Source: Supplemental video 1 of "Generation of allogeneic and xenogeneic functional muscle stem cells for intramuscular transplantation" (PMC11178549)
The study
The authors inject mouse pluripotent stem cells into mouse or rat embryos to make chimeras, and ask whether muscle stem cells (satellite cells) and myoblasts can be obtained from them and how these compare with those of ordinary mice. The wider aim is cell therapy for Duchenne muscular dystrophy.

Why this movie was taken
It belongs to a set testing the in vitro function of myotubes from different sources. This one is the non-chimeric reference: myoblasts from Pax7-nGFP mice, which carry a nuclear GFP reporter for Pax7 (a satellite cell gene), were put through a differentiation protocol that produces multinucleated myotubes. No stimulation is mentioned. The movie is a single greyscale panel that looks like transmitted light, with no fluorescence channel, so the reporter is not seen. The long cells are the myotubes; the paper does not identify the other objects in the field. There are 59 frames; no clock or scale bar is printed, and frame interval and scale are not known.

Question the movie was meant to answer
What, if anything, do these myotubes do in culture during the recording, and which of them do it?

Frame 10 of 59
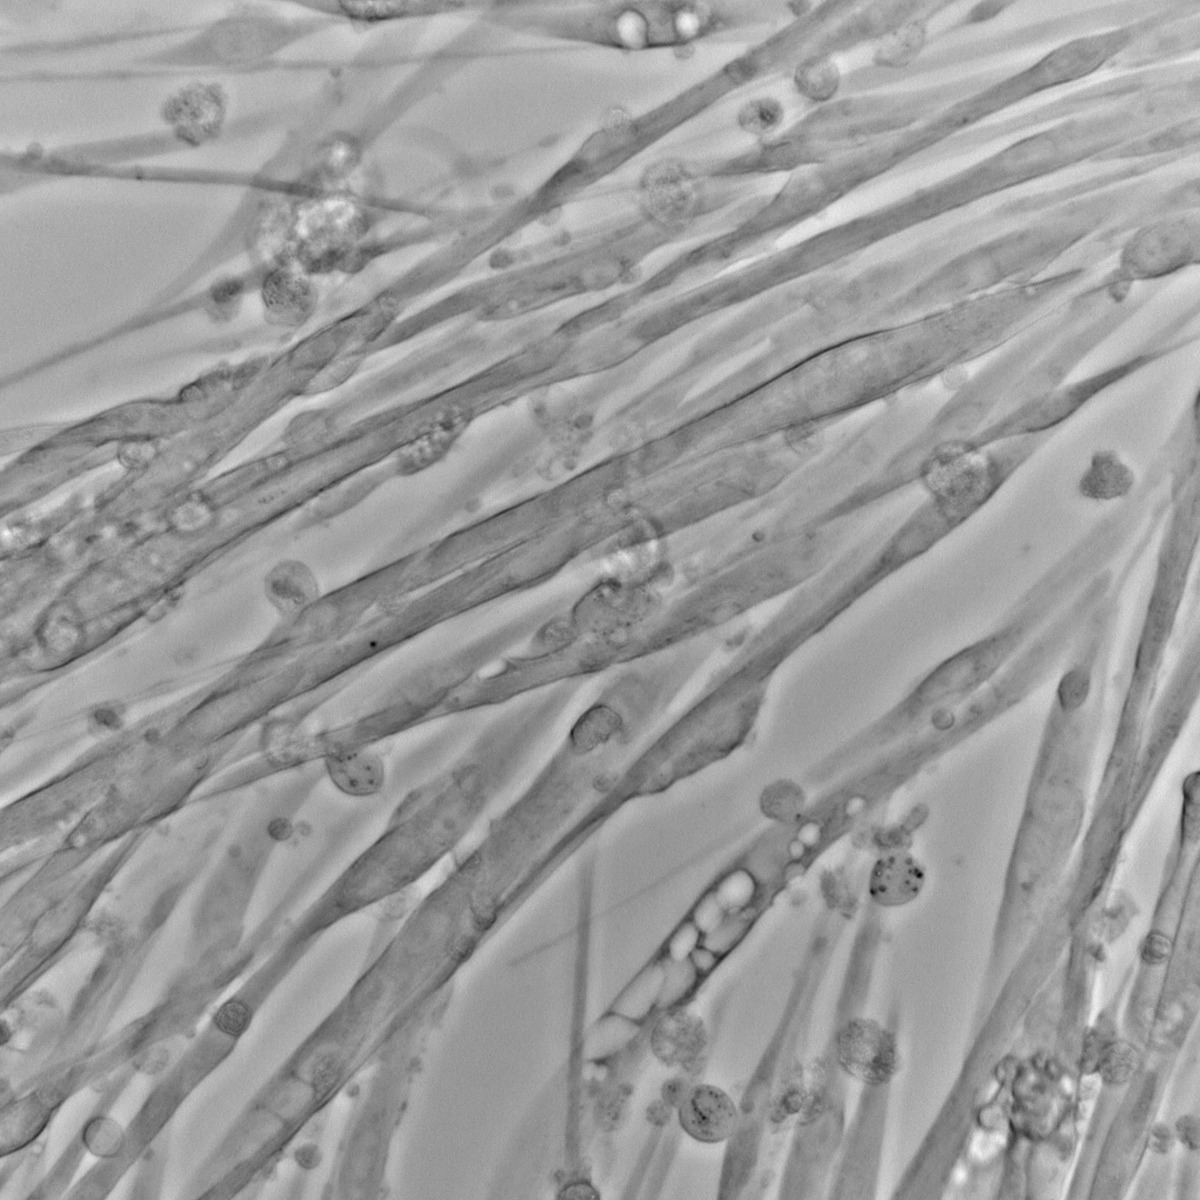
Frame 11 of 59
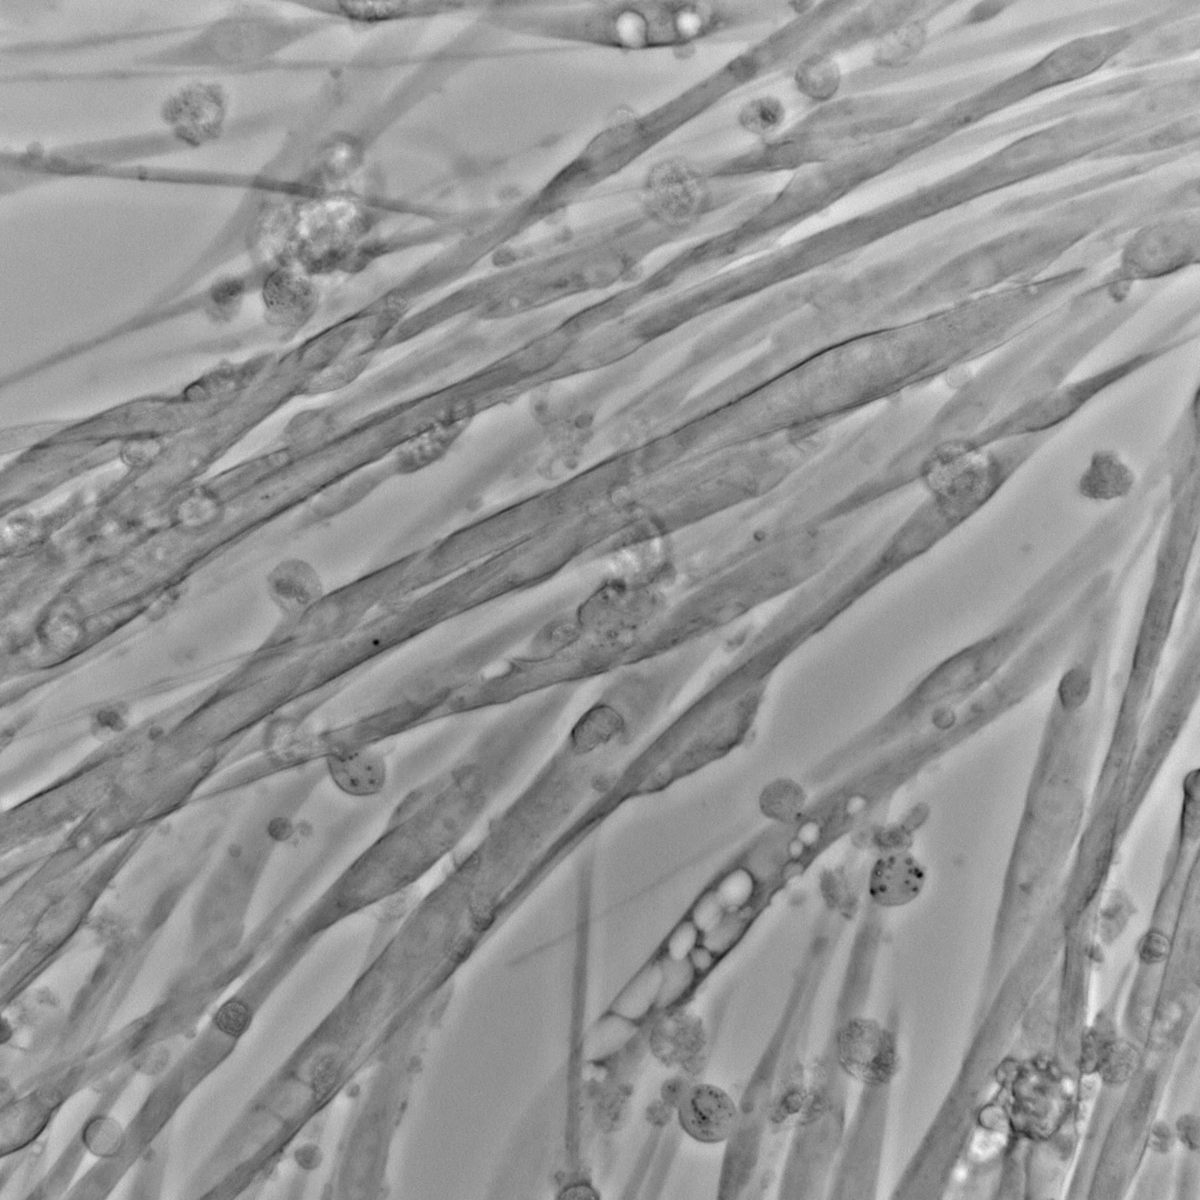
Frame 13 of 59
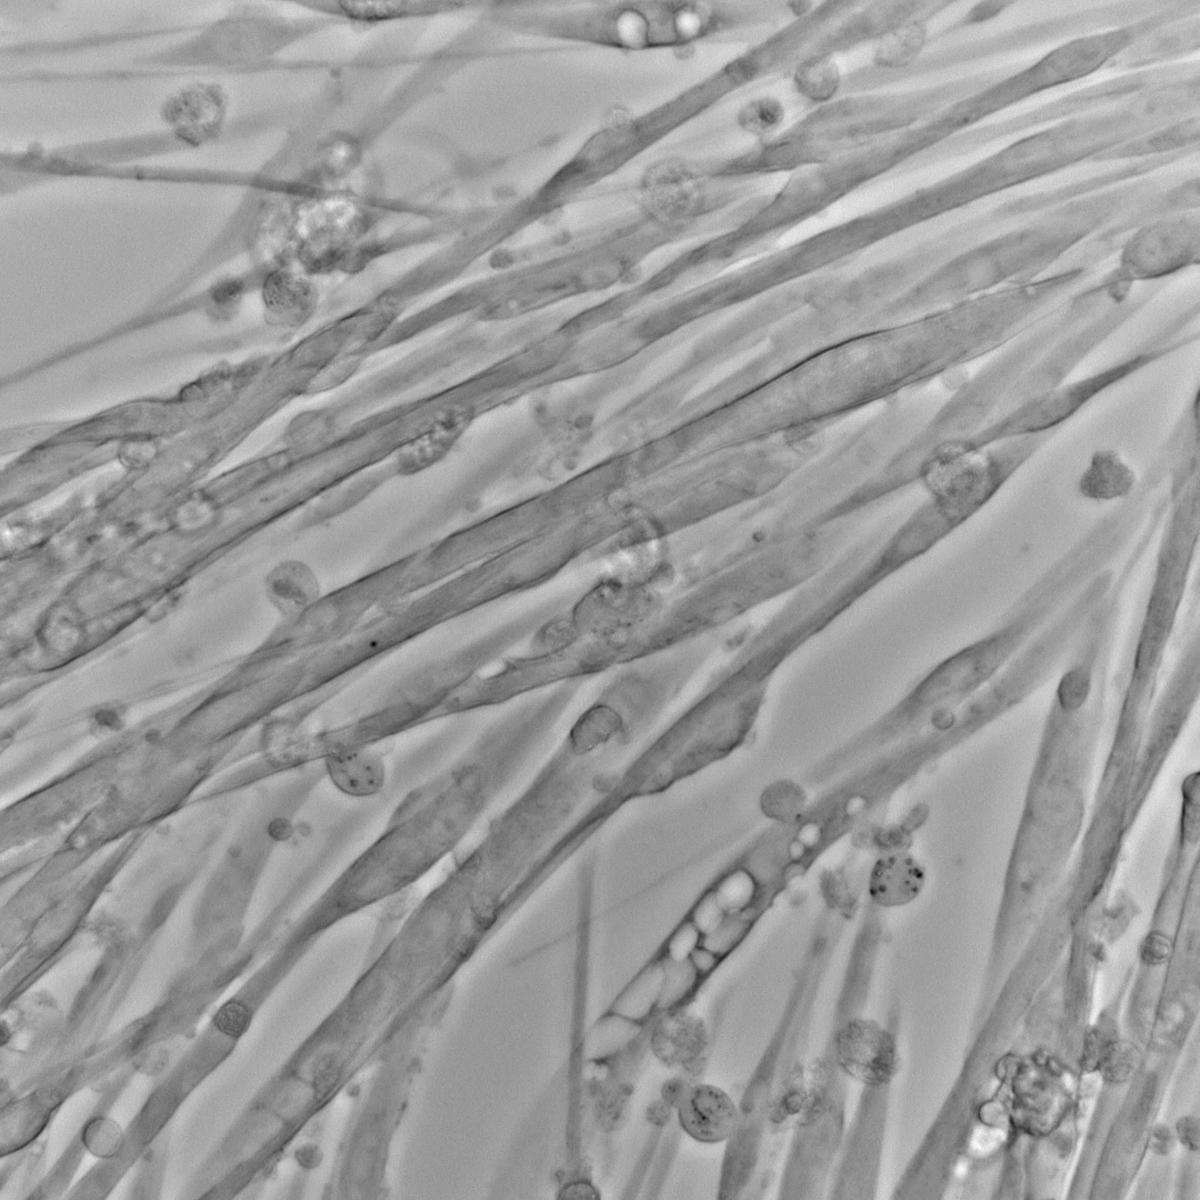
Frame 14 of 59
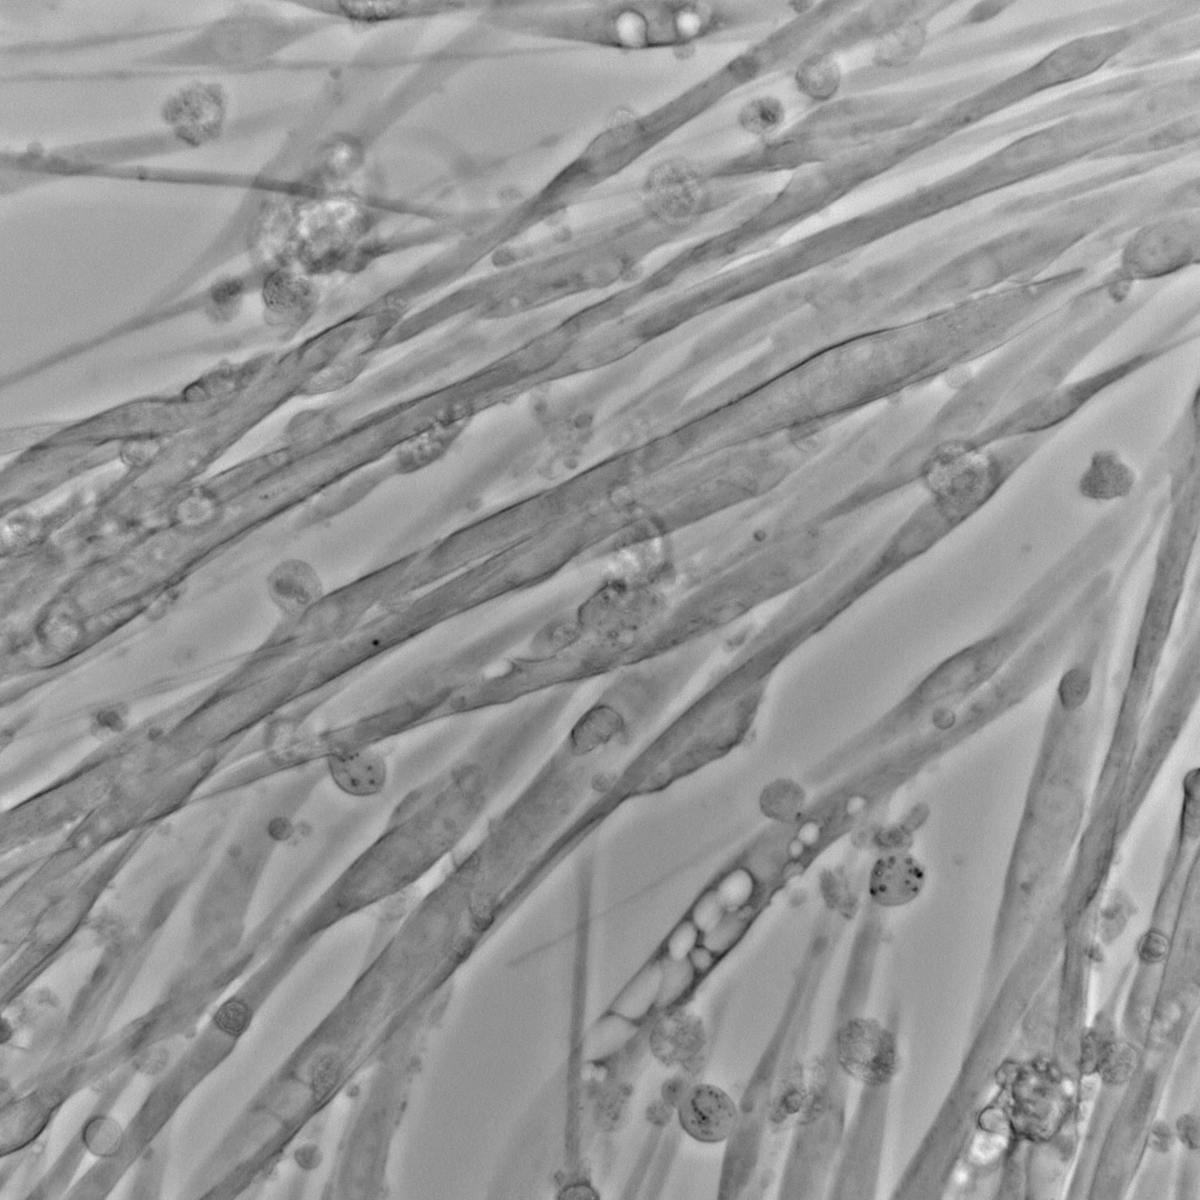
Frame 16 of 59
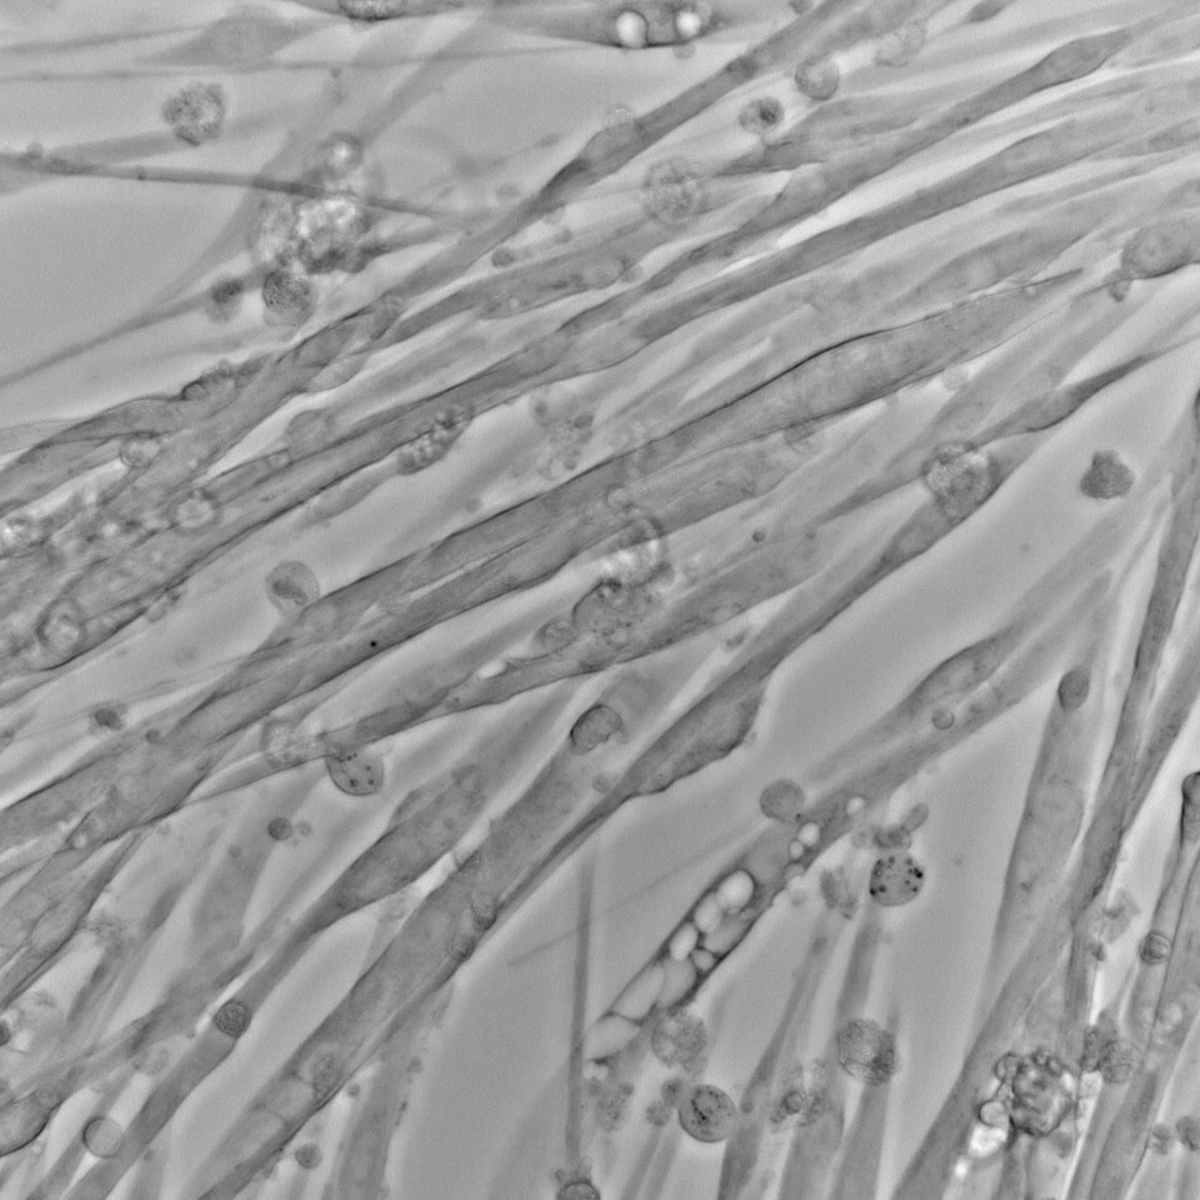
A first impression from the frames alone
Myotubes on opposite sides of a cell-poor gap seem to share one beat with a repeatable order, central first and steep last. Seen: in my notes the central strands are displaced in 13 frames and the steep strands in about 24, with 11 in common. Independence would predict about 5. Frames with central movement only (35, 59), central movement with the crossing just starting (32, 54), both displaced (10, 13, 16, 52), mainly the cluster high (20, 45, 47, 57) and only the cluster late (33, 36) can be placed on one loop. Known: neuron-free rat myotubes often fire in shared bursts, attributed to incomplete fusion or branching (PMC5095645). Inference: the two groups may be one branched syncytium, or be coupled electrically or mechanically outside the field, with a delay. The direction of the loop is less certain than the loop itself, because it comes from sorting undersampled frames.

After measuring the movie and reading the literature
One shared beat; the delay may be camera-made
Muscle cells on both sides of a gap in one culture field twitch together in a shared beat, but the apparent order, centre first and steep strand last, mostly follows height in the image and is probably made by row-by-row recording.

What cannot be tested here comes first: how the strands are linked, and how the camera reads its rows. Both mechanisms below are inferences, and everything about the shared beat comes from one field.

Mouse myotubes twitch spontaneously in this movie. The shared beat is real. Of 19 frames with central displacement, 15 also show the crossing displaced (6.1 expected); in three of the other four the crossing or cluster is displaced in the next frame, and the last is the end of the movie. Central, crossing and cluster positions fall on one loop, with R2 0.82 and 0.76 against at most 0.11 for circular shifts. The upper bundle twitches independently, which excludes stage and lamp effects. The steep strand shortens by about 4% and moves most far from the right-edge convergence, so it is probably active. Fusion, branching or electrical coupling outside the field would explain the shared beat.

The order, central first, is also in the pixels: early loop positions are followed by late residue in the next frame (rho -0.77, n = 22). Yet it probably is not biology. Apparent timing follows image height. In smooth traces row explains 90% and column 12%, with similar slopes in the left half and the steep group; the steep delay falls from 0.20 to 0.04 frame once the row law is removed. Rise and fall are shifted by similar amounts, and twitch width does not depend on row, as row-by-row recording predicts (principle: PMC13289718).

Several measurements weaken this. With looser selection row explains only about 39%; one of eight columns shows no rise slope; subsampled slopes range from 0.27 to 0.52. The right side is slightly later. In other movies one test has the same sign in 9 of 9 units but fails in the main movie, and another gave mixed signs. A real delay may remain underneath, and no camera details were found.

The paper says only that the myotubes contract spontaneously; the figures opened are of fixed cells, tissue and muscle force. Shared bursts in neuron-free myotubes are known (PMC5095645). New here is the movement of separate strands across a gap beside an independent unit, and possibly a right-edge strand following that second unit in 9 of 12 frames. Refilming with a global shutter, or rotated by 90 degrees, would settle the delay.

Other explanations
1. Real conduction delay, central to steep. FOR: loop order repeats, fast rise; residual 0.04 frame; looser fits leave much timing unexplained by row. AGAINST: timing shared across separate strands at one height; rise and fall shift together with no width change. As main cause 0.18; some real delay under the row effect 0.4.
2. Passive pulling of the steep strand by the central group. FOR: strands converge at the right edge; the vacuolated strand moves only 1.8 px and may be passive. AGAINST: 4% shortening, larger motion far from the vertex; the upper bundle does not drag its neighbours. 0.1. Stretch-triggered contraction: not excluded, 0.15.
3. Shared stage, focus or lamp change. AGAINST: independent upper bundle, still controls, brightness change uniform over rows. Below 0.02.
4. Chance overlap of two rhythms. AGAINST: circular shifts. Below 0.01.
5. Loop direction reversed. AGAINST: next-frame test. 0.12; the row law would hold either way.

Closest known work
PMC5095645 (opened): neuron-free rat myotubes fire concomitant bursts over 0.8 x 0.8 mm, some almost perfectly synchronised, others propagating at 150-200 cm/s, attributed to incomplete fusion or branching. Same: one event shared by many myotubes without neurons. Differs: electrical recording, rat. Left as new: seeing it as movement across a cell-poor gap in mouse myotubes, with an independent unit in the same field. PMC13289718 (opened): rolling shutter cameras and scanners capture rows at different times, so motion depends on row index. Same: the proposed mechanism. Differs: a correction method. PMC10427763 (abstract only): particle image velocimetry of light-driven myotubes.

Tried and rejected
Dense flow printed nothing but was saved and used; grid tracker gave no output. Loop test inside the upper unit was contaminated by regressors: not used. Second-component analysis of other movies gave mixed signs: against a uniform row law there, or an unreliable sign rule. Horizontal strands as a no-delay control were inconclusive, column rho -0.58 to 0.82 on components of 3-9% variance. Lag-1 asymmetry of whole traces was weak and once negative (-0.07 to 0.19); negative throughout in the upper unit (-0.03 to -0.23).

